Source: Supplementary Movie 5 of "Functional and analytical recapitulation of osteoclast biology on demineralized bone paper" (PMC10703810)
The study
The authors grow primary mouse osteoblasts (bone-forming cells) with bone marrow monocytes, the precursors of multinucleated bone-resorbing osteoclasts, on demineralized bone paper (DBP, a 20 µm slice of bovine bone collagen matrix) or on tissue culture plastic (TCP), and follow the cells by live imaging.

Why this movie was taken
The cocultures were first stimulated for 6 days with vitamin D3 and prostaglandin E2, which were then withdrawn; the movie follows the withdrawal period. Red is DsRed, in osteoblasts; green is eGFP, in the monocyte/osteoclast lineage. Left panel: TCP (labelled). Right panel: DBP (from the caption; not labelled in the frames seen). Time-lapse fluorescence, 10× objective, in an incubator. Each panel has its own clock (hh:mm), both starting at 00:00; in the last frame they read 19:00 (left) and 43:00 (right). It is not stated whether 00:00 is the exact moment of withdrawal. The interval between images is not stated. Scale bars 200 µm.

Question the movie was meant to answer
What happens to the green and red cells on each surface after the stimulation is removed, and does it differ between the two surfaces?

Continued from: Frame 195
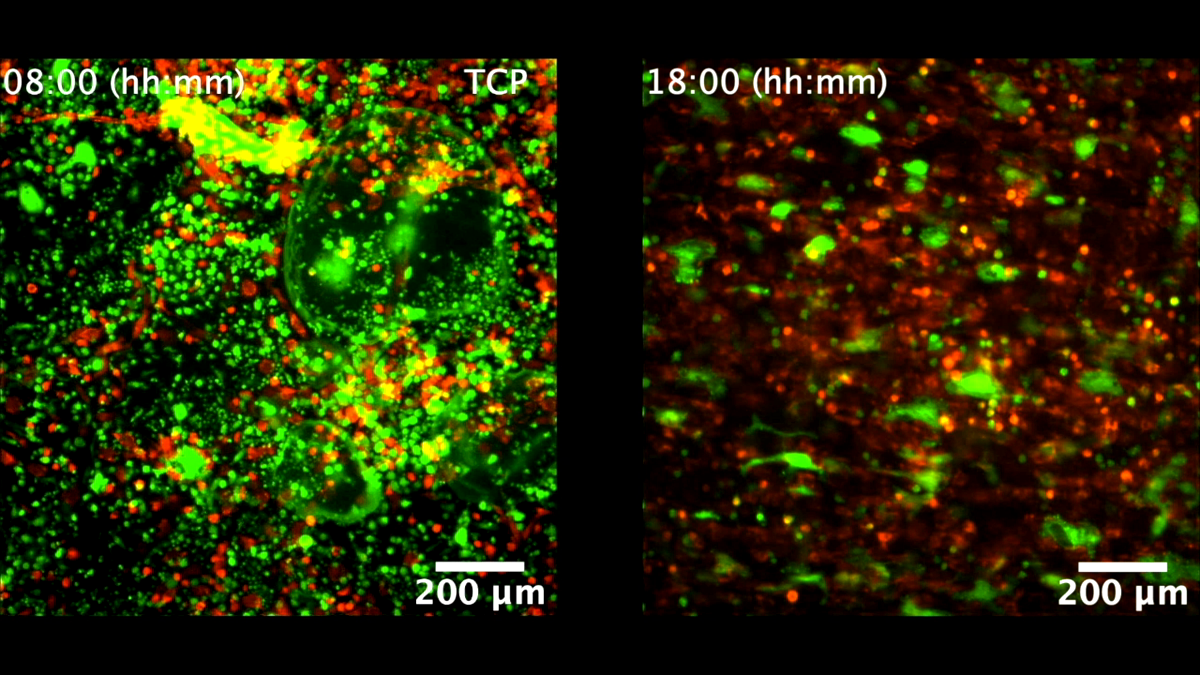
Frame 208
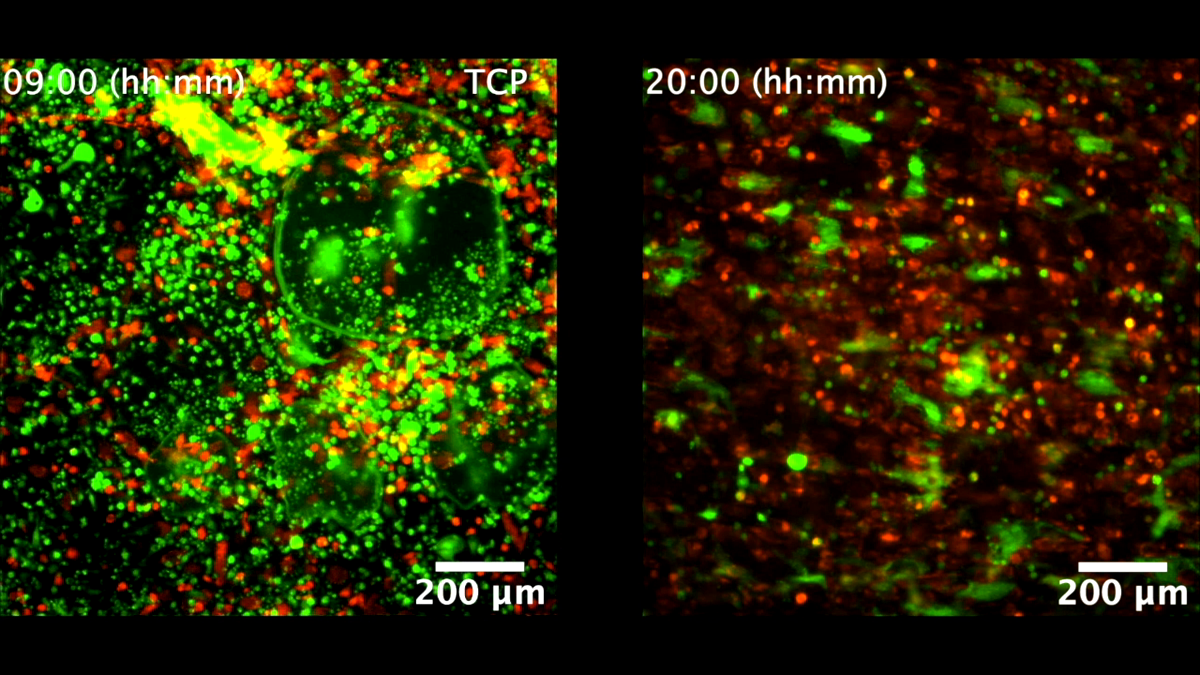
Osteoclasts on plastic are still reorganizing their edges and respreading. Over one hour, the joined disc's layered rim consolidates into a sharper, nearly continuous band, probably peripheral actin and adhesions. The DsRed process still crosses its interior with no eGFP rim along it, while both central masses remain separate, so fusion remains likely and overlap possible. The bright collapsed cell gives way to a faint, thin eGFP area among DsRed bodies, and the thick-edged ring becomes a broad, angular sheet; both fit flattening, although the first cell could have detached or left.

On DBP, one osteoclast-like cell near the lower right apparently migrates along the osteoblast axis, shifting over 100 µm in two hours and trailing a thin tail at 19:00, as expected when the rear releases last. The lower elongated cell instead loses its processes by 19:00 and rounds by 20:00 into a smooth sphere about 45 µm across. One process, cut off from the body at 19:00, is replaced by a row of small round eGFP bodies, which suggests fragmentation and early death. The upper cell loses its overlapping DsRed signal as it spreads irregularly, which favours transient contact over uptake.

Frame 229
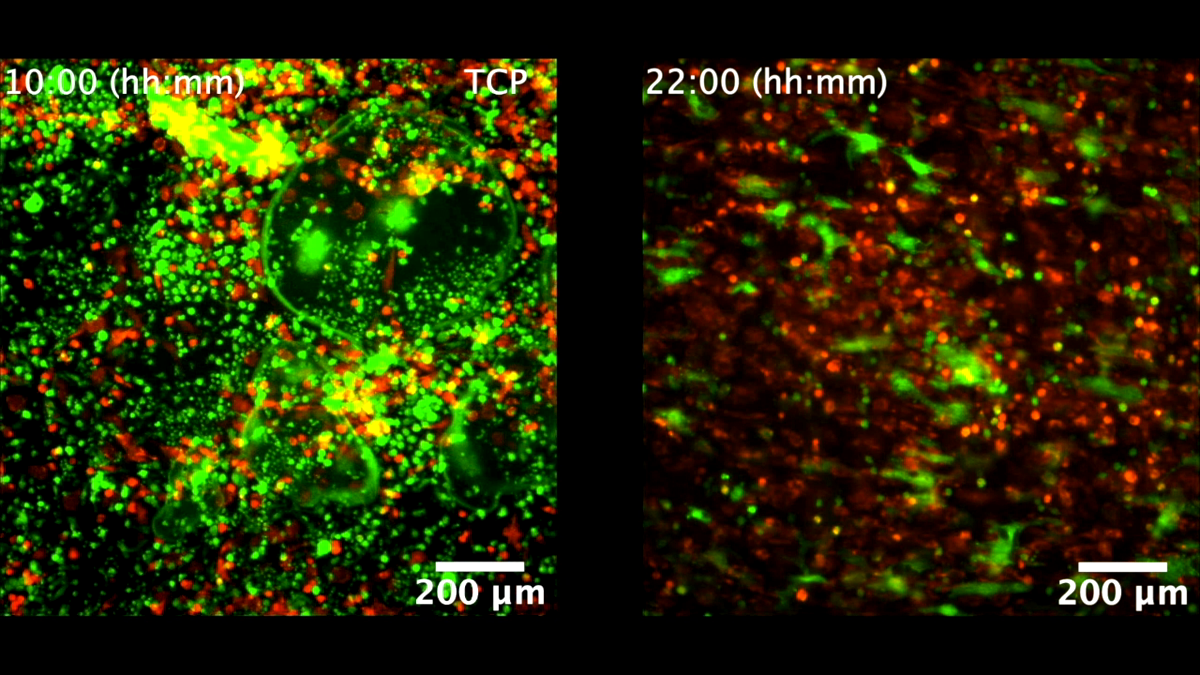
Osteoclasts on plastic are still expanding, so the earlier losses do not mark a steady decline. Within one hour the joined disc pushes its rim outward by tens of micrometres, to nearly 600 µm across. Its stretched right-hand mass rounds up beside the left one, and the only thing crossing the interior is the DsRed process. This favours a single merged cell reorganizing its cytoplasm, though the masses remain separate and overlap is still possible. Below it, the angular sheet becomes a broad disc roughly 300 µm across with a thick crescent along one edge, and its right-hand neighbour regains a defined border, both probably by renewed peripheral actin and adhesion.

On DBP, the lower cell that had rounded is still a sphere at 21:00 but gone by 22:00, as are most small eGFP bodies beside it. That strengthens the reading of death and clearance, although detachment is possible. The two pieces of the split cell are alive nine hours after separating: they lengthen toward each other by 21:00, then one becomes star-shaped by 22:00, with no clear fusion. Several other compact cells thin into slender, branched shapes, so fewer thick, bright ones remain.

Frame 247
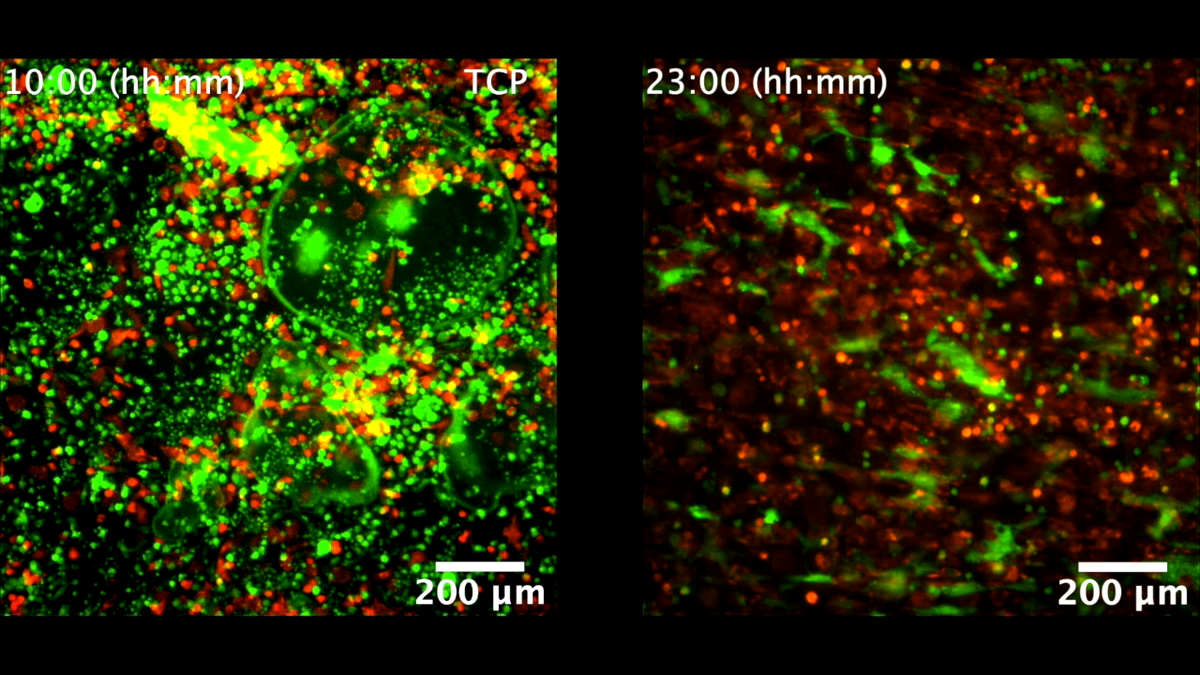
The eGFP cells on DBP remain motile, polarized and well attached at 23 hours, which argues against a general osteoclast collapse there. Over one hour, the star-shaped upper cell gathers into a compact body about 40 µm closer to its neighbour, leaving a long, thin process behind, as expected when the cell body advances before its rear adhesions release. The neighbour pushes out a forked protrusion on its far side, probably by actin assembly. The two remain distinct, so closer approach has still not produced visible fusion.

The central cell changes from a broad, irregular mass into a sharper-edged band roughly 200 µm long, set obliquely to the osteoblast axis, so that axis does not fix its direction. A small eGFP neighbour may have joined it, or the cell may simply have stretched. Its overlapping DsRed signal shrinks toward one end, compatible with shifting contact or displaced engulfed material.

The TCP clock and image have not advanced.

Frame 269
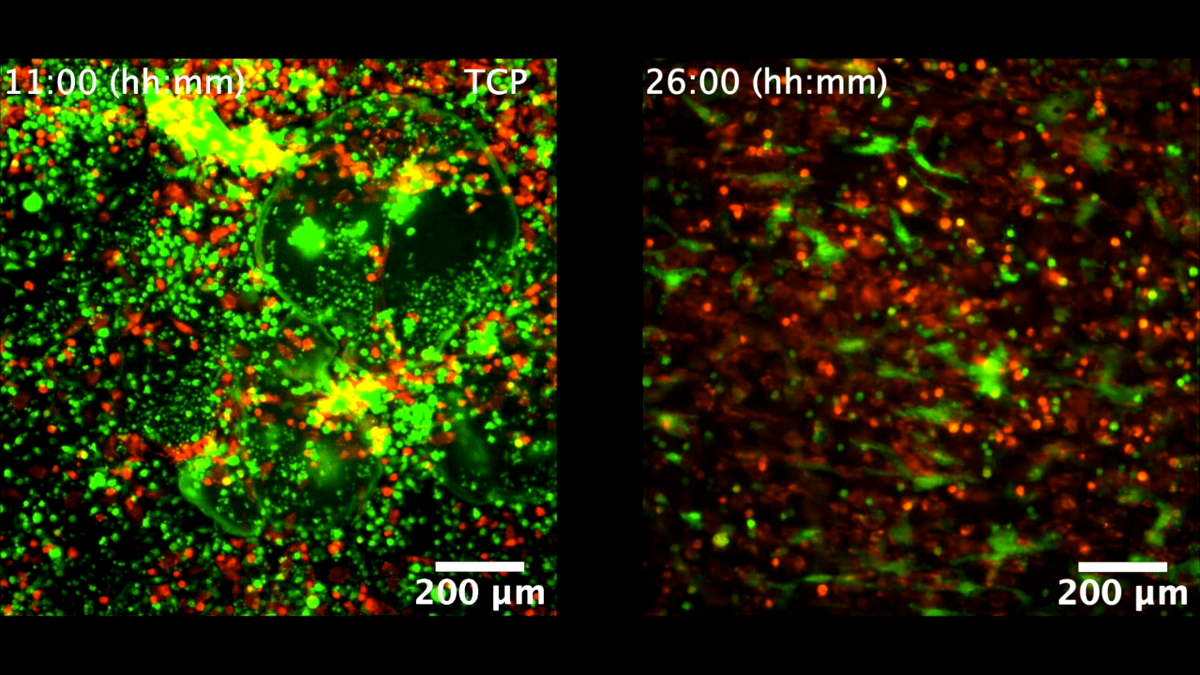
Osteoclasts on DBP keep cycling between stretched and compact shapes. The central cell is still a band at 24:00, then within one hour gathers into a compact body about half as long near its lower end. This suggests actomyosin contraction as the opposite end releases, and it develops short lobes by 26:00 rather than fragmenting. The upper pair, the two pieces of the split cell, comes into apparent contact at 24:00 to 25:00, but at 26:00 two bodies are still distinguishable, one now slender and curved, so contact has not led to clear fusion. To their left, a hooked cell also becomes compact.

On plastic, the joined disc stays spread over one hour. The DsRed process across it becomes more prominent, with DsRed bodies along it and unequal eGFP on its two sides, and the central masses move slightly apart. Because that process was already between the discs before they joined and no eGFP rim follows it, this does not argue for two cells; merger and overlap both remain possible. Below, the broad disc loses its thick crescent and the right-hand neighbour's edge turns diffuse, probably through adhesion disassembly, while the smaller lower-left cell strengthens its rim.

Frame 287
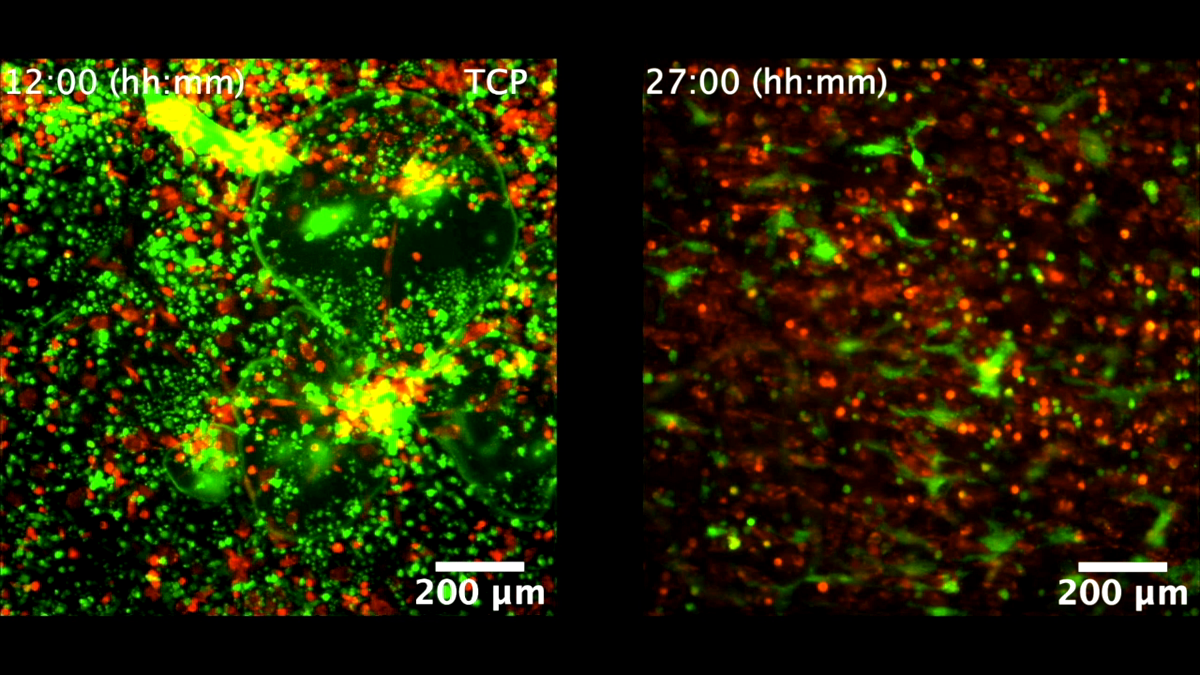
Osteoclasts on plastic are again strengthening and reshaping their edges. Within one hour the joined disc's rim becomes smoother and more nearly circular, and eGFP becomes similarly dim on both sides of the DsRed process. That process is probably an osteoblast extension crossing over or under the disc; it has kept its place since before the two discs joined, so equal eGFP on its two sides supports fusion without proving it. The disc's left mass flattens into a smooth oval. Below it, the two-signal mass thickens as nearby eGFP bodies gather around it, perhaps drawn in by a contracting cell sheet. The lower-left cell loses its strong rim and shrinks, while the right-hand neighbour regains an edge.

On DBP, the slender upper cell shortens into a compact body with thin processes touching its neighbour, still without clear fusion. Near the lower left, a rounded two-signal cell becomes irregular and an eGFP cell now touches it, which could be a dying cell being approached by a phagocyte or a chance contact.

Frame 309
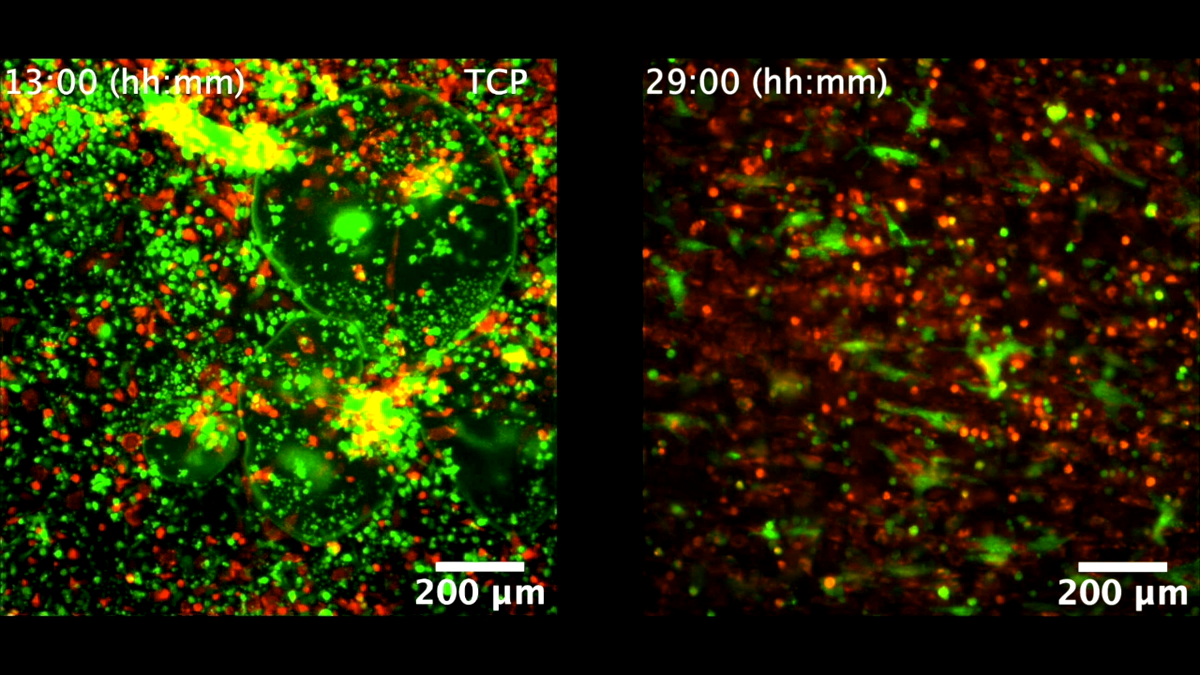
Osteoclasts on plastic still spread and rebuild their borders, so this hour again argues against steady loss. Below the joined disc, the broad sheet becomes a rounded disc with a thin, continuous eGFP rim that reaches the disc above, probably as peripheral actin and adhesions reorganize; both outlines remain where they meet, so there is no sign of fusion. The lower-left cell respreads, reversing its shrinkage. The joined disc's left mass gathers into a compact, rounder body, consistent with internal contraction in a cell whose edge stays attached. The two-signal mass stays compact.

On DBP, the upper pair separates by 28:00: the compact cell moves roughly 80 µm from its former position with a tapered tail, then extends short processes by 29:00. The two pieces of the split cell thus touched for several hours and parted again as separate cells rather than fusing. The central cell branches, while another lengthens along the osteoblast axis. The two-signal cell near the lower left is gone by 28:00, and the eGFP cell that had touched it sits rounded close to where it was, compatible with engulfment, though detachment is not excluded.

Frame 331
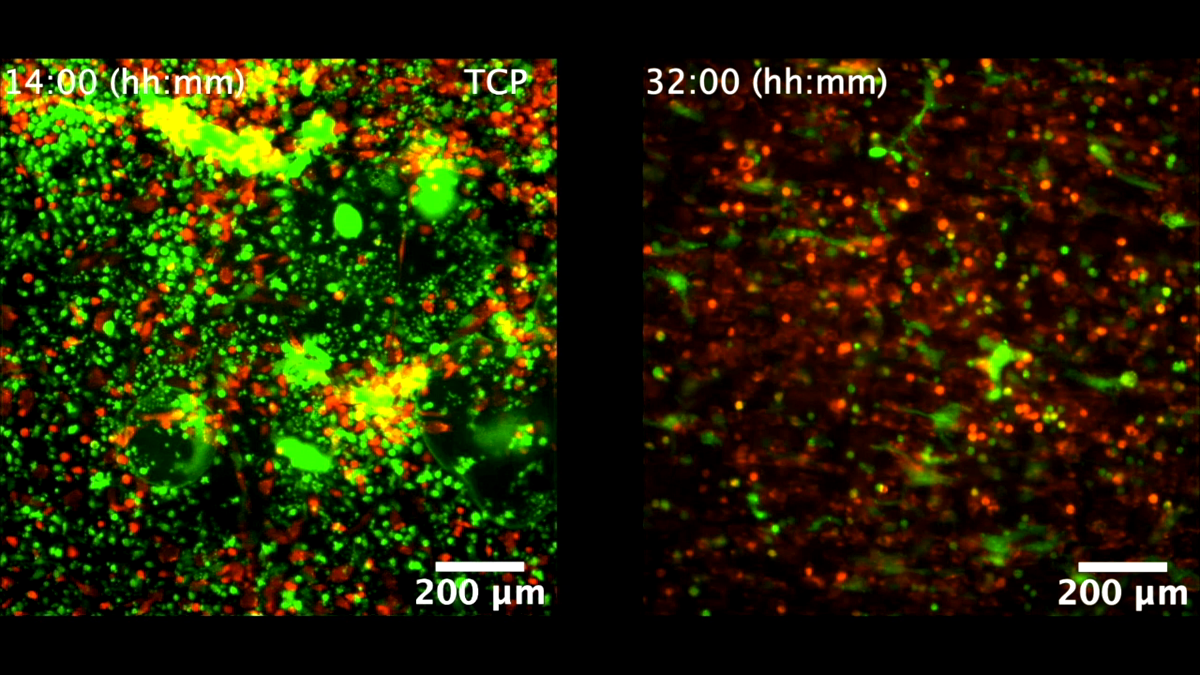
The two largest neighbouring osteoclasts on plastic collapse together, the most abrupt loss so far. Within one hour the joined disc loses its entire rim and the rounded disc below loses its own, probably because peripheral adhesions failed and actomyosin pulled the cytoplasm inward. Each leaves two dense eGFP masses, smooth or ruffled, with small bodies across the vacated area; the DsRed process that crossed the joined disc is still in place. Retraction, fragmentation or early death all fit. Because the joined disc ends as two separate masses, it gives no fresh support for fusion: two cells may have retracted, or one broken apart. Its lower-left and right-hand neighbours stay spread, so the failure is local rather than culture-wide.

On DBP, over three hours, large eGFP cells fall from about 20 to 15. The central cell narrows, then branches again. The two pieces of the split cell now meet different fates: one shows a dark, vacuole-like hole at 30:00 and condenses by 31:00 into a smooth, bright body about 45 µm long beside small round eGFP bodies, as in apoptosis, while the other thins into a long, branching process. A rounded cell below them, seen at 30:00 to 31:00, is gone from its place by 32:00, through death, detachment or movement. Turnover there remains cell by cell.

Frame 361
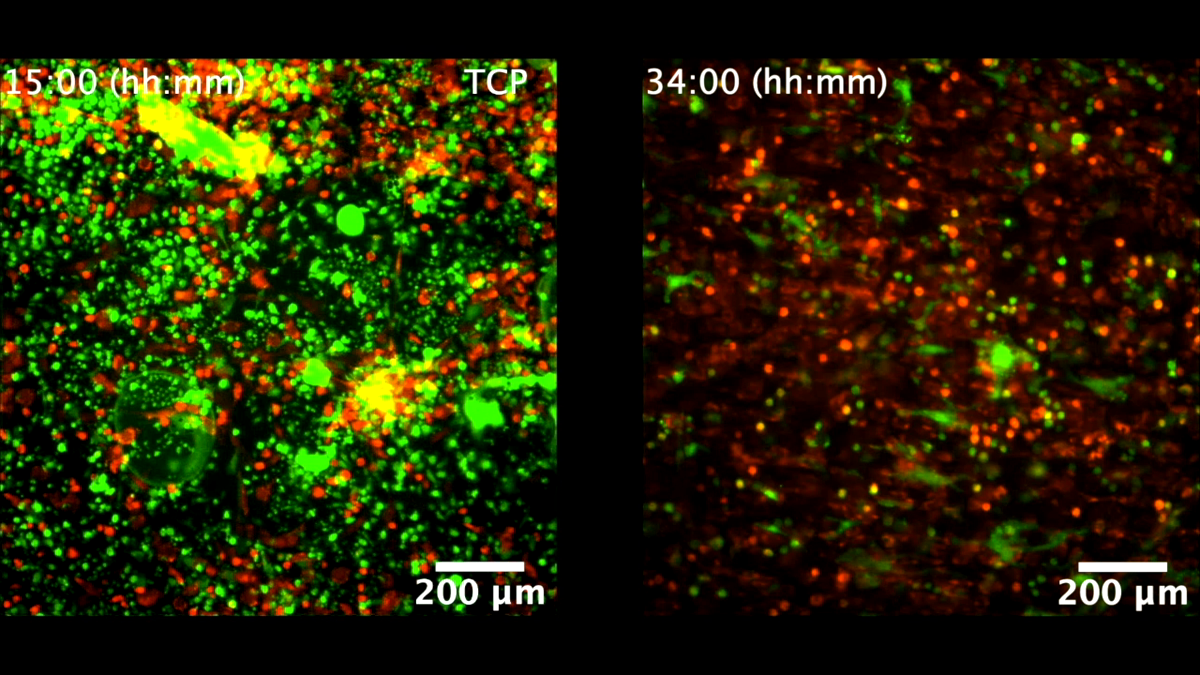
Osteoclast collapse on plastic now reaches a third large cell: within one hour the right-hand neighbour loses its thin, spread outline, leaving a dense, angular eGFP mass beside a bright strand, as expected if edge adhesions fail and actomyosin pulls the cytoplasm inward. My reading of a purely local failure was therefore too narrow, although the lower-left disc still enlarges upward with its edge attached. The earlier collapse also advances. The joined disc's right-hand mass disappears, while its left one rounds up; below, the ruffled and smooth masses shrink. More eGFP bodies now occupy the vacated area. Breakup or death with detachment is likely for some cells, but precursors moving in could supply some of these bodies.

On DBP, the central cell withdraws its branches by 33:00 and stays compact at 34:00. The condensed piece of the split cell is gone by 33:00, some 20 hours after it separated, so it survived fission but probably then died. Its partner's long process thins, then becomes beaded by 34:00, suggesting retraction or degeneration. Other eGFP cells remain elongated or ragged, so losses continue there without the abrupt collapse seen on plastic.

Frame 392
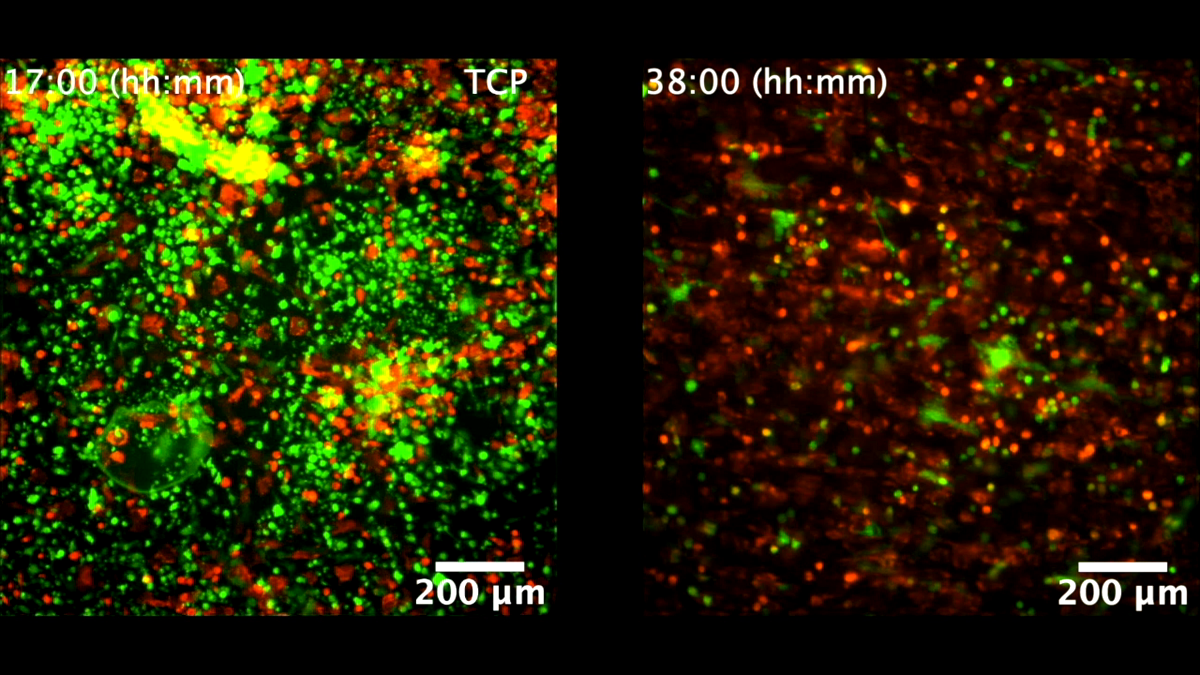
The collapse of the large osteoclasts on plastic now ends in their loss rather than in respreading, unlike much of the earlier rounding. By 16:00 the joined disc's round mass, the ruffled mass below it and the bright strand are gone, and the smooth mass has shrunk; the angular mass on the right persists, then disappears by 17:00. Small eGFP bodies fill the vacated area to about the density of its surroundings, so death with breakup and detachment is likely, although incoming precursors could contribute. The lower two-signal mass loosens into separate eGFP and DsRed bodies, which weakens my idea of a steadily contracting cell sheet. The lower-left disc alone keeps a thin rim, becoming angular, then smaller and rounder.

On DBP, over four hours, the central cell stays compact and attached, and an upper-left cell becomes star-shaped. The broad lower-right cell goes through what looks like apoptosis: it rounds and becomes covered in round blebs by 35:00, condenses by 36:00 to a bright body about 40 µm across with small round fragments beside it, and is gone by 38:00. Several elongated neighbours fade. Osteoclast loss therefore occurs there too, but piecemeal.

